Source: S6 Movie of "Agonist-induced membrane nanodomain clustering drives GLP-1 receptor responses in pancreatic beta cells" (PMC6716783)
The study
The authors examine how the glucagon-like peptide-1 receptor (GLP-1R), a G protein-coupled receptor and diabetes drug target, behaves in the plasma membrane, and how different agonists affect its membrane organisation, signalling and internalisation.

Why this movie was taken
It is one of four single-molecule tracking movies; the others show vehicle and two modified agonists, exendin-phe1 and exendin-asp3. CHO-K1 cells transiently express human GLP-1R at low level, with an extracellular SNAP-tag labelled with the fluorescent dye SNAP-Surface 549 (shown in grey; bright spots are labelled receptors). This cell was treated with 100 nM of the agonist exendin-4; the methods give 10-15 min of stimulation. Imaging is by TIRF, which shows mainly fluorescence at or near the membrane against the coverslip, at 37 °C. Blue overlays are drawn by tracking software: detected particles and their trajectories, not a second dye. Single panel. Images were acquired every 30 ms; many frames of the file appear to be duplicates. No clock or scale bar is visible.

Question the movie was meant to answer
How do individual receptors move, if at all, in the plasma membrane of a cell exposed to exendin-4?

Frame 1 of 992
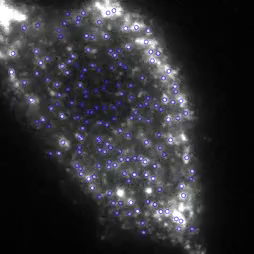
The basal membrane of this CHO-K1 cell carries human GLP-1R, a class B G protein-coupled receptor that binds peptide hormone through its extracellular domain and transmembrane core. From other work, the active receptor couples mainly to Gs, raising cAMP. It also recruits β-arrestins and is taken up rapidly into endosomes, largely through clathrin-coated pits in many cell types. Exendin-4 drives all of these strongly. A receptor's mobility can therefore report what it is engaged with: free receptors should diffuse, while those held in nanodomains, clusters or coated pits should slow or stop.

After exendin-4 exposure, many receptors remain at or near the membrane as discrete puncta across the cell's footprint, most of them picked up by the tracker. Their brightness is very uneven. Dim spots are probably single receptors or small groups, whereas the bright patches along the cell margin and two large, untracked spots toward the narrower end hold far more label. These could be receptor clusters, endocytic structures just beneath the membrane, or, at the margin, folded or overlapping membrane. The dimmer centre may reflect weaker adhesion there or less out-of-focus fluorescence. The study's vehicle cell opens with mostly small, similar puncta, which fits agonist-driven clustering, but that image is noisier, label level may differ and it is one cell. One frame cannot reveal movement.

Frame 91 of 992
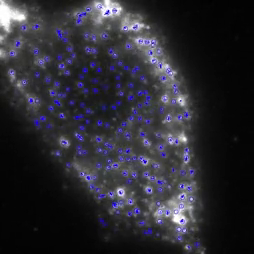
Most tracked GLP-1Rs are staying where they were. Their accumulated trajectories form tight knots no larger than the puncta themselves, and many spots keep the same neighbours as in the first frame. At 30 ms per image this spans at most about 2.7 s, less if duplicated frames add no time.

The study's vehicle cell behaves very differently: over the same number of frames its tracks spread and merge to cover about a quarter of the image, against about 6% here, and its puncta pattern is largely scrambled while this one is largely preserved. The receptors here are therefore probably confined after agonist, perhaps in nanodomains, clathrin-coated pits or other clusters. The vehicle images are noisier, which could inflate false linking, and there is one cell per condition.

A minority do wander, leaving short, elongated tracks near the upper-left side and along the lower margin, so mobility is mixed. The two large spots toward the narrower end, now tracked, also hold position, consistent with anchored clusters or docked endocytic structures.

The diffuse signal between puncta has dimmed, more likely from photobleaching than from receptor uptake in so short a time. Fast receptors may escape linking, so the tracks could overstate immobility.

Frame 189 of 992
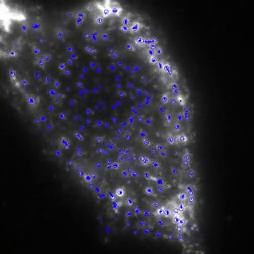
GLP-1R remains largely confined across the cell's footprint. Over at most another 2.9 s, many puncta keep their places relative to their neighbours, and their tracks are still compact. The two large spots toward the narrower end have barely moved, so their confinement persists for several seconds if the frame times are real. That favours stable holding, probably in clathrin-coated pits or nanodomains, over brief pauses in diffusion, but receptor tracks alone cannot tell these apart.

A mobile minority persists. Longer tracks run along the right margin, where receptors may be sliding along the edge, although the tracker could be linking neighbouring puncta instead. Between two puncta in the lower half lies an elongated patch of label. A punctum has been tracked at this site since the start, losing its track only shortly before the end of the interval, so this is probably a held cluster, or two receptors side by side, now seen without its track, rather than a passing vesicle.

Some tracks end and others begin, including a lost spot near the upper-left margin. Bleaching, linking failure or departure from the TIRF layer could explain this, so internalisation is not demonstrated.

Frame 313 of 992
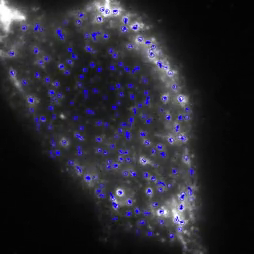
GLP-1R confinement now extends to at most about 9 s, with much of the puncta pattern preserved across the footprint. Many dim receptors in the centre still show only compact tracks, so restricted motion is not limited to the bright structures. Small domains or attachment to cytoskeletal or endocytic scaffolds could produce this.

One structure below the centre, earlier resolved as two adjacent tracks, is now brighter, with a short tail. The tail points at a neighbouring site that was tracked until partway through this interval. Receptors may be gathering there, a vesicle or tubule may be moving closer to the coverslip, or the neighbour's own label may make the tail. A bright structure on the right margin, by contrast, stays in place and fades only as fast as the cell as a whole. The elongated patch seen between two puncta is again a tracked punctum at the same site, so its receptors are held rather than in transit.

Several faint central tracks have ended, most simply through bleaching or missed detection. Indeed, one bright punctum left of centre loses its track while remaining in place, showing directly that a lost track need not mean internalisation.

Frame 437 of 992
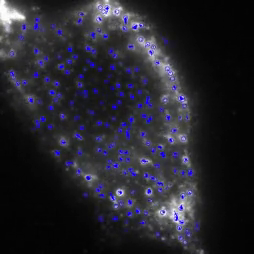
GLP-1R remains mostly confined for at most another 3.7 s, about 13 s in total. Central dim receptors and the two large spots toward the narrower end keep their places. The bright punctum left of centre, untracked before, is tracked again at the same site, confirming that its receptors never left.

Some receptor-bearing structures move without travelling far. The tailed one below the centre stays put while its track lengthens along the tail, and in the bright patch near the narrow end a track runs back and forth along a short line. This fits tethered vesicles or tubules, or receptors restricted by a membrane fold, although tracker switching between crowded puncta could look similar.

Near the upper-left margin, one track briefly spreads into a wider knot, suggesting looser confinement. Faint particles wander along the dim lower-left edge. Here some may be background, since a detection also appears outside the cell's right margin. No net loss of receptors to internalisation can be discerned.

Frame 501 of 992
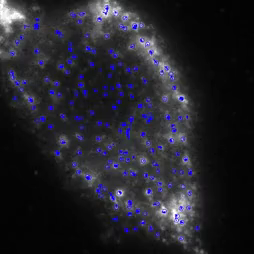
GLP-1R stays predominantly confined for at most another 1.9 s, about 15 s in total. The large spots toward the narrower end and many dim central receptors hold their sites. Such persistence fits stable anchoring, though the tracks cannot distinguish coated pits from other nanodomains.

The tailed structure below the centre loses its tail and becomes a rounder spot at nearly the same place, while a fresh, compact track replaces the elongated one. A tethered tubule or vesicle may have retracted or tilted, or a neighbouring receptor may have bleached or moved away; scission is not shown.

In the bright patch near the narrow end, the back-and-forth track gives way to short tracks on two adjacent spots. This strengthens the earlier alternative that the tracker was switching between crowded receptors.

Another receptor's narrow track near the centre lengthens slightly, suggesting motion restricted to a line, perhaps by a membrane fold or cytoskeletal corral.

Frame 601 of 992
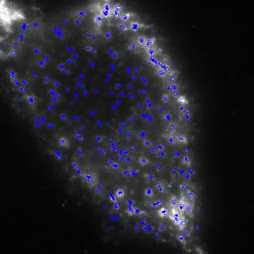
GLP-1R remains predominantly confined for at most another 3 s, about 18 s in total. The two large spots toward the narrower end, and many dim receptors across the centre, keep their sites, so stable holding is still the best reading.

One place changes clearly. Between those two large spots and the narrow tip, label builds up beside a dim receptor, about a third brighter than at the start of the interval once overall fading is allowed for, and the receptor's track lengthens toward it as a short line. Receptors may be joining a growing cluster, or a vesicle or tubule may be coming closer to the coverslip; the track could also be linking old and new spots.

Near the upper-left margin one compact track spreads into a broader knot, suggesting a looser corral. Along the upper-right margin tracks lengthen into a chain following the cell edge. This could be sliding along the edge, but neighbouring puncta lie so close there that false linking is equally plausible.

The narrow central track noted before lasts most of the interval, then ends; a short new track marks a dim spot at the same site, so retracking is likelier than departure. A bright right-margin structure also loses its track while staying in place, so neither case shows internalisation.

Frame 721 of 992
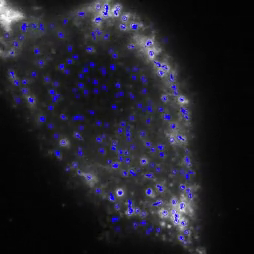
GLP-1R stays predominantly confined for at most another 3.6 s, about 22 s in total. Many receptors across the dim centre keep compact tracks and the same neighbours, while the large round spots toward the narrower end stay put.

Confinement can vary at a single site. Near the upper-left margin the broad knot ends early in the interval, and a new track at its edge then stays compact. A receptor may have settled into a tighter domain, or the knot may have joined neighbouring particles. Conversely, one compact track left of centre stretches into a short line, as if its receptor gained a little room along a fold or barrier.

The chain along the upper-right edge gives way to short tracks at the same sites, favouring false linking over sustained sliding. The bright right-margin structure is tracked again in place, confirming it never left. Faint central tracks come and go, probably through bleaching, threshold detection or receptor exchange; they show no net internalisation.

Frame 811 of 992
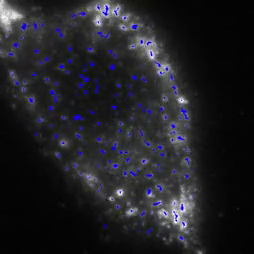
GLP-1R stays mostly confined for at most another 2.7 s, about 24 s in total. The two large spots toward the narrower end keep their sites, as do many central receptors, which still favours lasting anchorage.

The bright body that built up between those spots and the narrow tip gathers further. It gains roughly another fifth in label, allowing for overall fading, and becomes a compact, elongated structure, while the line-shaped track leading to it ends. Receptors may have concentrated into one cluster, or an endocytic vesicle or tubule may have settled against the membrane; its identity is unknown.

Some receptors briefly get more room. Right of centre, a compact track spreads into an elongated knot early in the interval, then breaks into small local tracks. A receptor may have escaped a corral and been recaptured, or the tracker may have joined neighbours. Along the right margin, a new tracked spot appears between two existing ones and persists, consistent with receptor capture or a previously undetected cluster.

Many dim central tracks are missing in this image but were drawn two frames earlier. That is too abrupt for bleaching or endocytosis and is most likely a lapse in the tracking display. At the lower-left margin, a bright structure keeps its label while one track gives way to two adjacent ones.

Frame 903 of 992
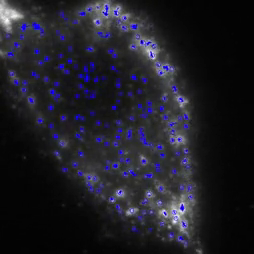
GLP-1R remains mostly confined for at most another 2.8 s, about 27 s in total. The two large spots toward the narrower end and many central receptors still hold their sites. The dim central tracks that were briefly missing are back almost at once, within a few frames and at the same sites, so those receptors never left. The bright body near the narrow tip also stays where it formed.

Some confinement seems to loosen. Right of centre, two short tracks lengthen toward each other until they nearly form a chain. A receptor may be hopping between neighbouring corrals, but linking of adjacent dim receptors would look the same. Near the upper-left margin another compact track spreads into a wider knot.

A bright spot below and right of centre gains a short tail, pointing toward the cell centre, opposite to the tail it had earlier, while its base stays put. A tethered tubule swinging round or an arriving neighbour might do this. In the bright patch near the narrow end, a line-shaped track again gives way to two separate spots, which favours tracker switching there.

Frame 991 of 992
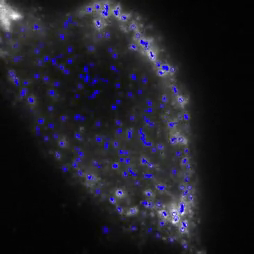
GLP-1R remains mostly confined for at most another 2.6 s, completing about 30 s. The two large spots toward the narrower end, the newer bright body near the tip and many dim central receptors still hold their sites, so most tracked receptors appear anchored or caged, with a small mobile minority.

Right of centre, the two lengthening tracks join into a nearly continuous chain early in the interval. A third track farther up almost meets it for a time and then shortens again. This fits a receptor hopping between corrals or moving along a barrier, but linking of neighbours remains possible. The spot below and right of centre loses its centre-pointing tail early on. A track then extends from it in the opposite direction and ends at a second punctum, as with a tethered tubule or adjacent receptors. Near the upper-left margin, the wide knot gives way to a compact track, so loosening there did not last.

A compact track appears late over the faint lobe at the lower-left edge, which is several times brighter than bare glass, so it probably marks receptor in thin or weakly attached membrane rather than background. The study's vehicle cell ends with tracks merged across much of its footprint, which supports an agonist effect on confinement, though from one cell per condition; internalisation is not shown.

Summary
GLP-1R is a hormone receptor that, from other work, signals mainly through Gs, recruits β-arrestin and is rapidly internalised. Its mobility can reflect what holds it: free receptors diffuse, while those in nanodomains, clusters or coated pits slow or stop. In this exendin-4-treated cell, many receptors remained at or near the basal membrane as puncta of very uneven brightness. By about 2.7 s most tracks were compact knots, and that pattern lasted to the end, about 30 s at most (less if duplicated frames add no time). Two large spots near the narrower end kept their sites throughout, as did many dim central receptors. A minority wandered, spread into wider knots or formed short lines, some of them temporarily. Between about 15 and 24 s, label gathered into a new bright body near the narrow tip and stayed there. Average label over the cell fell by about 40%, smoothly, probably largely by bleaching. Many central tracks were missing near 24 s (frame 811) for only a few frames, a display or detection lapse rather than a change in the cell. No internalisation was demonstrated.

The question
Most tracked GLP-1Rs move very little after exendin-4, staying in confined areas for seconds, while a smaller group appears more mobile. Frames 91 and 189 show compact tracks early; frames 313, 501 and 991 show sites retained over much longer. The study's other cells make the contrast plain. By frame 91 tracks cover about 6% of the image here and 9% with exendin-asp3, but 21% with exendin-phe1 and 27% with vehicle, where they merge across the footprint. Over 90 frames the puncta pattern keeps a correlation of 0.85 here against 0.19 in vehicle. From other work, exendin-4 and exendin-asp3 internalise the receptor strongly and exendin-phe1 weakly (PMC5913239), so confinement and uptake rank alike, which does not show that one causes the other. Limits remain: one cell per condition, noisier vehicle and phe1 images that may inflate false linking, fast receptors that may escape tracking, and no scale bar to measure diffusion.

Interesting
1. A bright structure just below and right of centre has a tail at about 9 s (frame 313), is rounder at 15 s (frame 501), has a tail in the opposite direction, toward the cell centre, near 27 s (frame 903), and then a track back along the first direction by 30 s (frame 991). The first tail points at a site where a neighbour was tracked for much of the movie. A tethered tubule could swing or extend repeatedly, or dim neighbours could come and go. Low confidence; test with clathrin or endosome markers and microtubule disruption.

2. A bright body forms near the narrow tip between frames 501 and 811, gaining about 60% in label after allowing for overall fading, and then keeps its site. It may be a growing receptor cluster, or a vesicle or tubule settling at the membrane. High confidence in the gain, low in the cause; test with alternating TIRF and widefield imaging plus a clathrin or dynamin marker.

3. Two compact tracks right of centre (frame 811) become a nearly continuous chain (from about frame 903 to 991), possibly a receptor hopping between cytoskeletal corrals. Low confidence, as false linking fits equally well; test with sparser labelling, faster imaging and actin disruption.

